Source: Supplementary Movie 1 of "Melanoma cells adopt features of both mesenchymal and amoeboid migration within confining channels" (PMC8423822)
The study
The authors load human melanoma A375-M2 cells into microfabricated PDMS channels (100 µm long, 8 µm high and wide, PDMS on all four sides), film them, and ask how they move under 3D confinement, varying the channel coating and adding inhibitors.

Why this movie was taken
It belongs to the basic description of untreated cells in channels coated with fibronectin (10 µg/mL). It shows one cell, which the authors class as "phenotype 1", expressing the focal adhesion marker EGFP-paxillin (frame label "Paxillin"). There is one panel, in greyscale with contrast apparently inverted, so darker should mean more paxillin signal. The channel appears to run vertically in the frame. The printed clock runs from 0 to 156 min over 40 frames, or about 4 min per frame if evenly spaced. No scale bar is seen in the two frames checked; the stated 8 µm channel width gives an approximate scale. The focal plane of the movie is not stated.

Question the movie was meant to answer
How do the cell's two ends and its paxillin signal behave over time inside the channel, and does the cell move?

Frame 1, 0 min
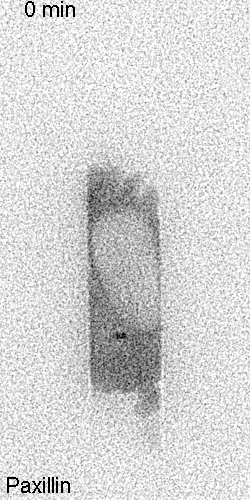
A single A375-M2 melanoma cell has plugged an 8 µm fibronectin-coated channel, so its membrane can meet adhesive wall on all sides and it can extend only along the channel axis. In cells on flat fibronectin, integrins bind the matrix and recruit paxillin, a scaffold linking them to actin and to signals that drive protrusion and adhesion turnover. Net movement requires asymmetry: one end must advance while the other releases and retracts. Confined cells can also move with weak adhesion, using contractility and wall friction, so the movie asks whether the two ends differ and whether the cell travels.

At present the cell spans roughly 26 µm and shows no settled front or rear. Paxillin is mostly diffuse in the cytoplasm at both ends, with a thin rim along the walls; the large pale region between them is probably the nucleus, which excludes paxillin and nearly fills the width. One end is ragged and faint at its margin. The other is blunt but sends a narrow, fading extension along one wall, either a protrusion or a retraction remnant. No clear adhesion plaques stand out at the tips, though noise and focal plane could hide them. The compact paxillin-rich spot beside the nucleus lies away from both tips, so it may be an aggregate or a perinuclear pool rather than an adhesion.

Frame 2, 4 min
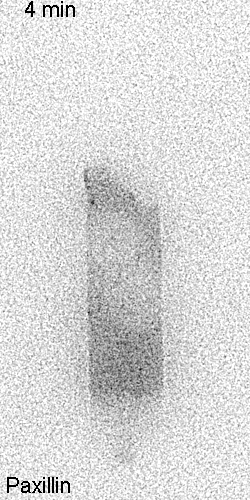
Both ends of the cell are remodelling their margins within minutes, but the body has barely moved, so neither end yet acts as a committed front. The formerly ragged end is now slanted: it still reaches as far along one wall but has drawn back about 1.5 µm along the opposite wall. Uneven grip would do this, with cortical contraction pulling in the side that holds less well; local loss of actin-driven protrusion would look similar. A slightly denser paxillin rim at the tip that stayed put hints at adhesion there, but it is not above noise.

At the blunt end, the wall-hugging extension has gone and a faint, tapering one now lies nearer the channel's middle, which suggests a short-lived protrusion was replaced or shifted. The blunt margin itself has crept backward by about 1 µm, so for the moment cytoplasm is spreading at the end opposite the slanted one. The paxillin-rich spot by the nucleus is no longer visible, consistent with a mobile or out-of-plane aggregate. Paxillin looks paler and the nuclear outline softer, which a focus change could explain, so I would not infer adhesion loss.

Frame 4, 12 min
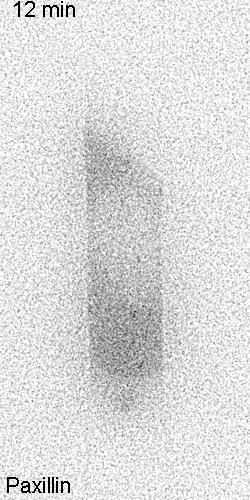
The cell has polarised its movement: the slanted end now acts as a front and the blunt end as a rear, though 8 minutes is too short to call the direction settled. The front has advanced about 4 µm along its leading wall and about 3 µm along the other. The pale nuclear region followed by about 2.5 µm and the blunt rear edge by about 1.5–2.5 µm, or 0.2–0.3 µm/min. The trailing extension shortened faster, mostly in the first 4 minutes, so it now looks like a tail being reeled in, not a protrusion. These unequal shifts argue against stage drift alone.

Actin-driven protrusion along one wall, coupled to rear contraction, could produce this, as could contraction pushing cytoplasm forward; paxillin cannot separate them. The denser tip rim seen earlier has not persisted as a distinct patch, which weakens the idea of a stable adhesion there, although softer focus could hide small ones. Most paxillin remains diffuse in the cytoplasm behind the nucleus.

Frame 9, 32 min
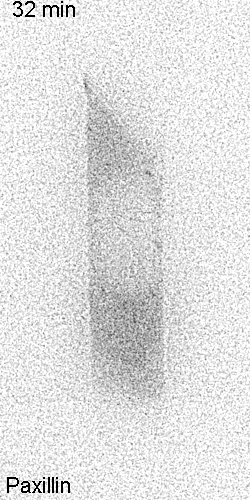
The cell is now stretching more than travelling: its front pushed on while its body slowed. The front gained roughly 3–4 µm along its leading wall. About half of that came by 16 min, and after a softly focused pause a narrow tip stood out at 28 min, so the apparent late burst may be partly refocusing. The opposite corner gained about 4 µm by 28 min and then slipped back about 1 µm, which leaves the front a sharper wedge. The nuclear region advanced only about 1–1.5 µm. The rear did not follow as one edge: the corner opposite the leading wall spread backward by nearly 2 µm around 24 min while the narrow tail disappeared, leaving a broader, slanted margin. My earlier "reeled-in tail" and front–rear commitment were therefore premature.

Protrusion without matching rear release would lengthen the cell this way, probably through actin growth along the better-gripped wall. Paxillin is now concentrated at the extreme tip. A small spot near the opposite front corner held its place from 28 to 32 min, and a fainter one on the opposite wall beside the nucleus has recurred within about 0.5 µm since 16 min; both behave as wall-anchored adhesions could. Sharper focus may have revealed the tip and corner spots, so I would not claim that they have just assembled. Most paxillin still fills the rear cytoplasm diffusely.

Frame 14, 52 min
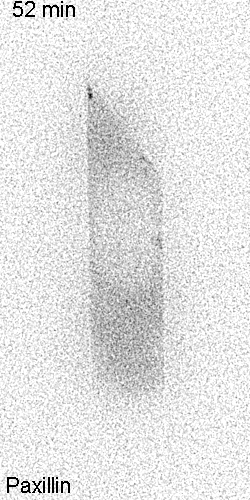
The cell has stopped travelling and is holding on: its front has stalled while paxillin gathers at a few fixed sites. The leading tip and the nuclear region moved by no more than about 0.5 µm. The densest paxillin at the tip shifted about 1 µm rearward by 40 min, by sliding or by fresh assembly, and then condensed into a compact spot along the wall that has kept its place since, as an integrin adhesion gripping fibronectin would; the persistent signal makes focus alone a weaker explanation. A fainter spot beside the nucleus, on the opposite wall, also held position, and two small spots now recur along the slanted edge.

The far corner of the front drew back gradually by 1–1.5 µm: it was still pointed against its wall at 36–40 min and rounded from 44 min. Contractile actin pulling the edge between anchored points could do this, though reduced protrusion would look similar. At the rear, a short extension along one wall came and went, leaving a blunter margin with diffuse paxillin. Grip at the front is evidently not enough to move the body, perhaps because traction or rear release is insufficient.

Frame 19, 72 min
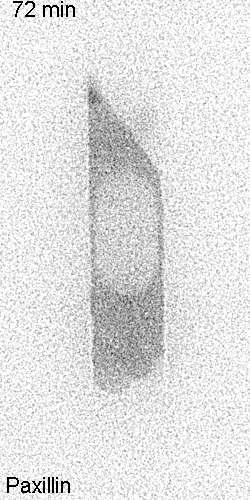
The cell is still holding its place while its rear margin reshapes. The leading tip and nuclear region stay within about 1 µm of where they were, so 20 minutes of grip has produced no net travel. At the rear, the edge began blunt, was still nearly flat at 64 min, and ended slanted: the side opposite the leading wall withdrew about 2 µm over the interval while the leading-wall side extended by under 1 µm. Local contraction or loss of grip at one corner, with cytoplasm bulging or protruding at the other, could do this, though part of it may be a different optical slice.

The paxillin spot near the tip kept its position through 68 min, apart from a defocused moment at 60 min, supporting a long-lived adhesion. The fainter spot on the opposite wall beside the nucleus also held its place, so the cell is probably gripped along its flank as well as at its tip. The blurring of the tip spot at 72 min probably does not mean disassembly: the nucleus and cytoplasm sharpened at the same time, suggesting a deeper focal plane and an adhesion nearer another channel face. A faint haze beyond the slanted front may be an out-of-focus protrusion.

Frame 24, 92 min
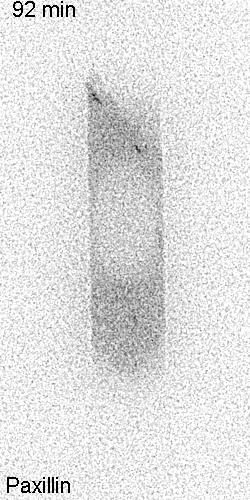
The cell has resumed advancing, but mainly by filling in its lagging corner while the leading tip holds. Along the wall opposite the tip, the front edge moved forward about 5 µm by 88 min, turning the steep wedge into a shallower slope; fainter cytoplasm now reaches further still. This supports the earlier haze as a thin or out-of-focus protrusion. Actin growth or cytoplasm pushed by contraction could fill the corner.

The tip adhesion is sharp again, with the nucleus blurred, as at 76 min, so its fading was a focus effect and it probably grips a channel face. It has changed shape, from a compact spot along the wall to an oblique streak pointing down the slanted edge. A second streak lay on that edge at 76 min; one at nearly the same place now lies inside the cell. The margin has apparently passed over an adhesion, as expected if protrusion extends beyond a gripped site. Each of the two now sits about 1 µm nearer the other than at 40–52 min, probably because a contractile actin bundle along the old edge pulls on both, although rebuilding at new sites would look similar.

The nuclear region crept forward by at most about 1 µm, and the rear withdrew 1–1.5 µm, more on the leading-wall side, and rounded off. The body follows only slightly, without obvious adhesion plaques at the rear.

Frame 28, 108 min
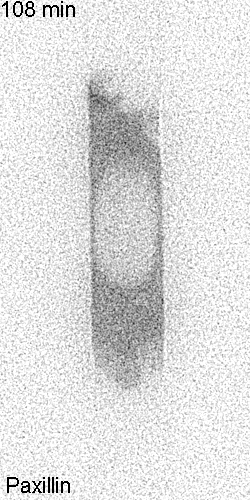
The cell has stalled again, and its rear is reshaping instead of following the front. The leading tip holds within about 1 µm, while between 100 and 108 min the rear margin bulged out by roughly 1 µm near the channel's middle as the corners beside it drew in slightly. The bulge already showed at 104 min, with the tip adhesion still sharp, so refocusing alone does not explain it. Contraction driving cytoplasm into a weakly held margin, or local actin growth, could produce it. The slight creep of the body has not continued: the nuclear region shows no further advance.

The tip adhesion kept its place through 104 min; its blur at 108 min coincides with a sharper nucleus, again suggesting a deeper focal plane. The streak inside the front dimmed after 92 min while the tip stayed sharp, yet a faint spot remained at exactly the same place through 104 min. That adhesion probably lost paxillin without disassembling completely.

The front margin, smooth until now, has turned uneven by 108 min, with a small lobe beyond the adhesion on the leading wall and a step beside it. The refilled corner has gained no clear ground and remains thin or partly out of focus.

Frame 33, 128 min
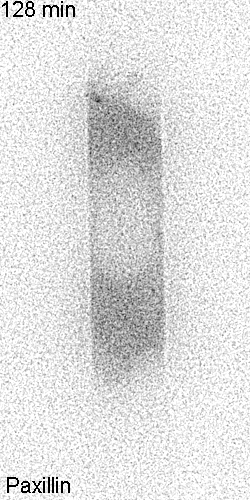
The cell remains parked, with small edge movements at both ends that do not add up to travel. The nuclear region stays within about 0.5 µm through 120 min. At the front, a bump on the slanted edge at 112 min was gone by the next time point, and a narrow spike along the leading wall at 120 min had given way by 124 min to a low, rounded lobe just beyond the adhesion, itself reduced to haze at 128 min. These are brief protrusions that failed to make a lasting grip; their rounded outlines would fit blebs as well as actin-driven lobes.

The tip adhesion reappears sharply at its old site at 124 and 128 min while the nucleus blurs, so its earlier fading was again a focus effect. It has recurred for almost 90 minutes, against lifetimes of about 20–90 minutes reported for adhesions in flat culture (PMC6639384), so this is a very long-lived grip or one rebuilt at the same place. The shallower front slope may partly reflect this shift toward a channel face.

The rear bulge was not sustained backward movement: it shortened by about 1 µm by 120 min as cytoplasm filled the corner opposite the leading wall, then a faint tapering margin returned. Redistribution of cytoplasm under contraction could do this; no clear rear adhesion appears.

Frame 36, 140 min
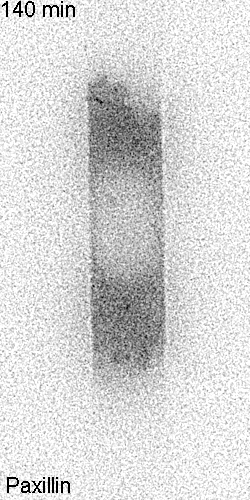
The cell's front has become much more active, sending short-lived lobes past its anchored tip without pulling the body along. By 132 min a faint, round-ended lobe had pushed about 3.5 µm beyond the tip adhesion along the leading wall. It had shortened by about 1.5 µm by 136 min, while a rounded lobe rose near the opposite wall, then disappeared as a distinct lobe by 140 min. The leading-wall side has now re-extended as a broader, stepped protrusion. Local actin growth could drive this. Pressure-driven blebs fit the rounded outlines and fast turnover better: A375-M2 cells are predominantly amoeboid in 3D collagen, and amoeboid cells often bleb (PMC7281393); another A375-M2 cell filmed with the same marker in this study shows similar round lobes at both ends. Sampling every 4 minutes cannot settle it.

The tip adhesion stays fixed as membrane extends beyond it. It was dimmer at 136 min and is a streak again at 140 min, when the nuclear outline is soft. Focus near a channel face can account for its sharpness now, but the dip came without a clearer nucleus, so paxillin content may vary too.

At the rear, the corner on the leading-wall side withdrew about 1–1.5 µm by 136 min, leaving a blunter margin and faint haze. The nuclear region gained no ground.

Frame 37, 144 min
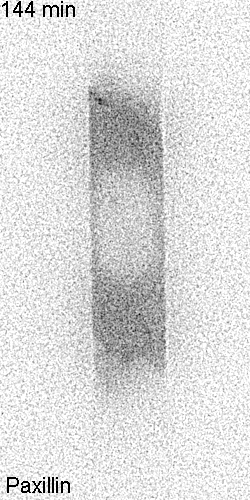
The cell's latest front protrusion has lost its distinct shape beside the anchored site, so another attempt to extend has failed to become forward movement. The stepped lobe along the leading wall is gone, with its margin about 0.5 µm further back, and the front is again a smooth slope with faint haze ahead. The tip adhesion has not moved and remains a compact paxillin spot while the edge settles around it. Grip therefore appears to persist behind the protrusion without spreading into it, leaving the lobe open to retraction by cortical contraction or loss of actin support; a small focus change could add to its flattening.

At the rear, the dense cytoplasm reaches slightly further, by well under 1 µm, along the wall opposite the leading one, while the other corner has thinned into haze. Contraction redistributing cytoplasm, or a local protrusion, could produce this asymmetry, although a focus shift may account for much of it. The nuclear region is essentially stationary, and no clear adhesion marks the rear.

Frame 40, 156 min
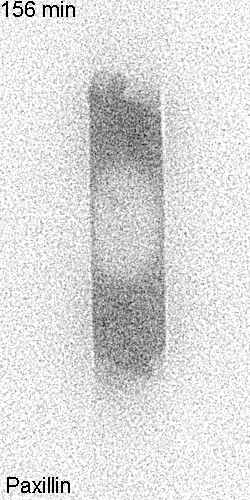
The cell ends the movie still protruding at both ends without moving its body. At the front, a faint narrow lobe had extended about 1.5–2.5 µm along the leading wall by 148 min, beside a second lobe near mid-channel. By 156 min the first had shortened by about 1 µm but broadened and filled with cytoplasm, while the opposite corner advanced roughly 1 µm, leaving a stepped edge. Local actin growth could drive this, as could pressure-driven blebs filling with cytoplasm.

The tip adhesion was less compact at 148 min, dimmed further at 152 min and is barely distinguishable at 156 min. This time the nuclear outline and wall rim are no sharper than at 144 min, when the spot was clear, so a deeper focal plane does not readily explain the loss. The adhesion has probably weakened or begun to disassemble, though so few time points cannot exclude a temporary dip. No new paxillin spot marks the lobes.

At the rear, the corner opposite the leading wall rounded off while the middle bulged, reversing the earlier asymmetry. The nuclear region stayed put. Over 156 min the cell has lengthened from about 25 to 33–35 µm, with its body shifting only about 5 µm, mostly early: elongation and edge activity without sustained migration.

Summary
An A375-M2 cell plugging a fibronectin-coated channel can extend only along its axis. Travel requires protrusion, grip and rear release to be coordinated, and here they rarely were. From 0 to 12 min the body advanced about 2.5–3 µm as the trailing extension shortened. By 32 min the front had stretched into a wedge along one wall while the body slowed. From about 40 to 148 min a paxillin focus, probably an integrin adhesion, recurred at one site behind the tip; it lengthened into an oblique streak, and its dimmest spells before 132 min coincided with focus changes. Weaker spots held along the slanted front edge (about 28–104 min) and on the wall beside the nucleus (about 16–104 min). The lagging front corner filled by 88–92 min, when the nuclear region crept forward at most about 1 µm, but the cell then stalled. From 108 min, and strongly from 132 min, the front sent short-lived lobes past its adhesion, driven by actin growth, pressure or both, while the rear kept reshaping. The tip adhesion dimmed over the last 12 min without a focus change to explain it. The cell ended 33–35 µm long, from about 25 µm, or roughly 30 µm including its faint initial tail. The nuclear region moved about 5–6 µm, mostly early.

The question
The movie answers this partly. Both ends stay active but behave differently: the front gains about 10 µm, while the main rear margin fluctuates and ends only 1–2 µm forward (compare 0, 32 and 156 min). The cell moves slightly, then essentially holds its place, as the nuclear region shows between 92 and 156 min. Paxillin is mostly diffuse throughout. Its compact spots appear near the front (32, 92 and 128 min) and faintly on one flank, with no clear plaque at the rear. Focus changes, noise and a single imaging plane leave rear grip and exact adhesion lifetimes unresolved. One cell cannot show how typical this is, and paxillin alone cannot identify the driving force.

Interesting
1. The cell extends past an adhesion that stays within about 1 µm, without gaining ground (92, 128–144 min). Its persistence of about 100 min exceeds the 20–90 min reported in flat culture (PMC6639384). New protrusions may fail to build grip. The fixed site is fairly certain, the cause uncertain. Z-stacks with paxillin and F-actin reporters, plus local adhesion ablation, could test it.

2. The tip adhesion and the one on the slanted edge come about 2 µm closer between 40–48 and 88–96 min, as the tip spot turns along the line joining them. A contractile actin bundle may pull on both; the shift is moderately certain, the bundle a guess. Imaging F-actin and myosin, with cutting of the bundle, could test it.

3. Paxillin-containing cytoplasm lengthens on both sides of the nuclear region, from roughly 5 to 9 µm in front and 7 to 11 µm behind (0 versus 156 min). The cell may have swelled, or thinned and filled its channel less completely. The lengthening is moderately certain, though the initial tail and focus complicate it; a volume change is speculative. Volumetric imaging with a cytoplasmic dye could separate these.

4. Late lobes rise and collapse within 4–8 min (132–156 min), possibly blebs displacing the earlier wedge-like protrusion. They resemble the round lobes of another A375-M2 cell filmed in this study. Confidence in a switch is low. Second-scale imaging of membrane and actin, with Arp2/3 or ROCK inhibition, would distinguish the mechanisms.

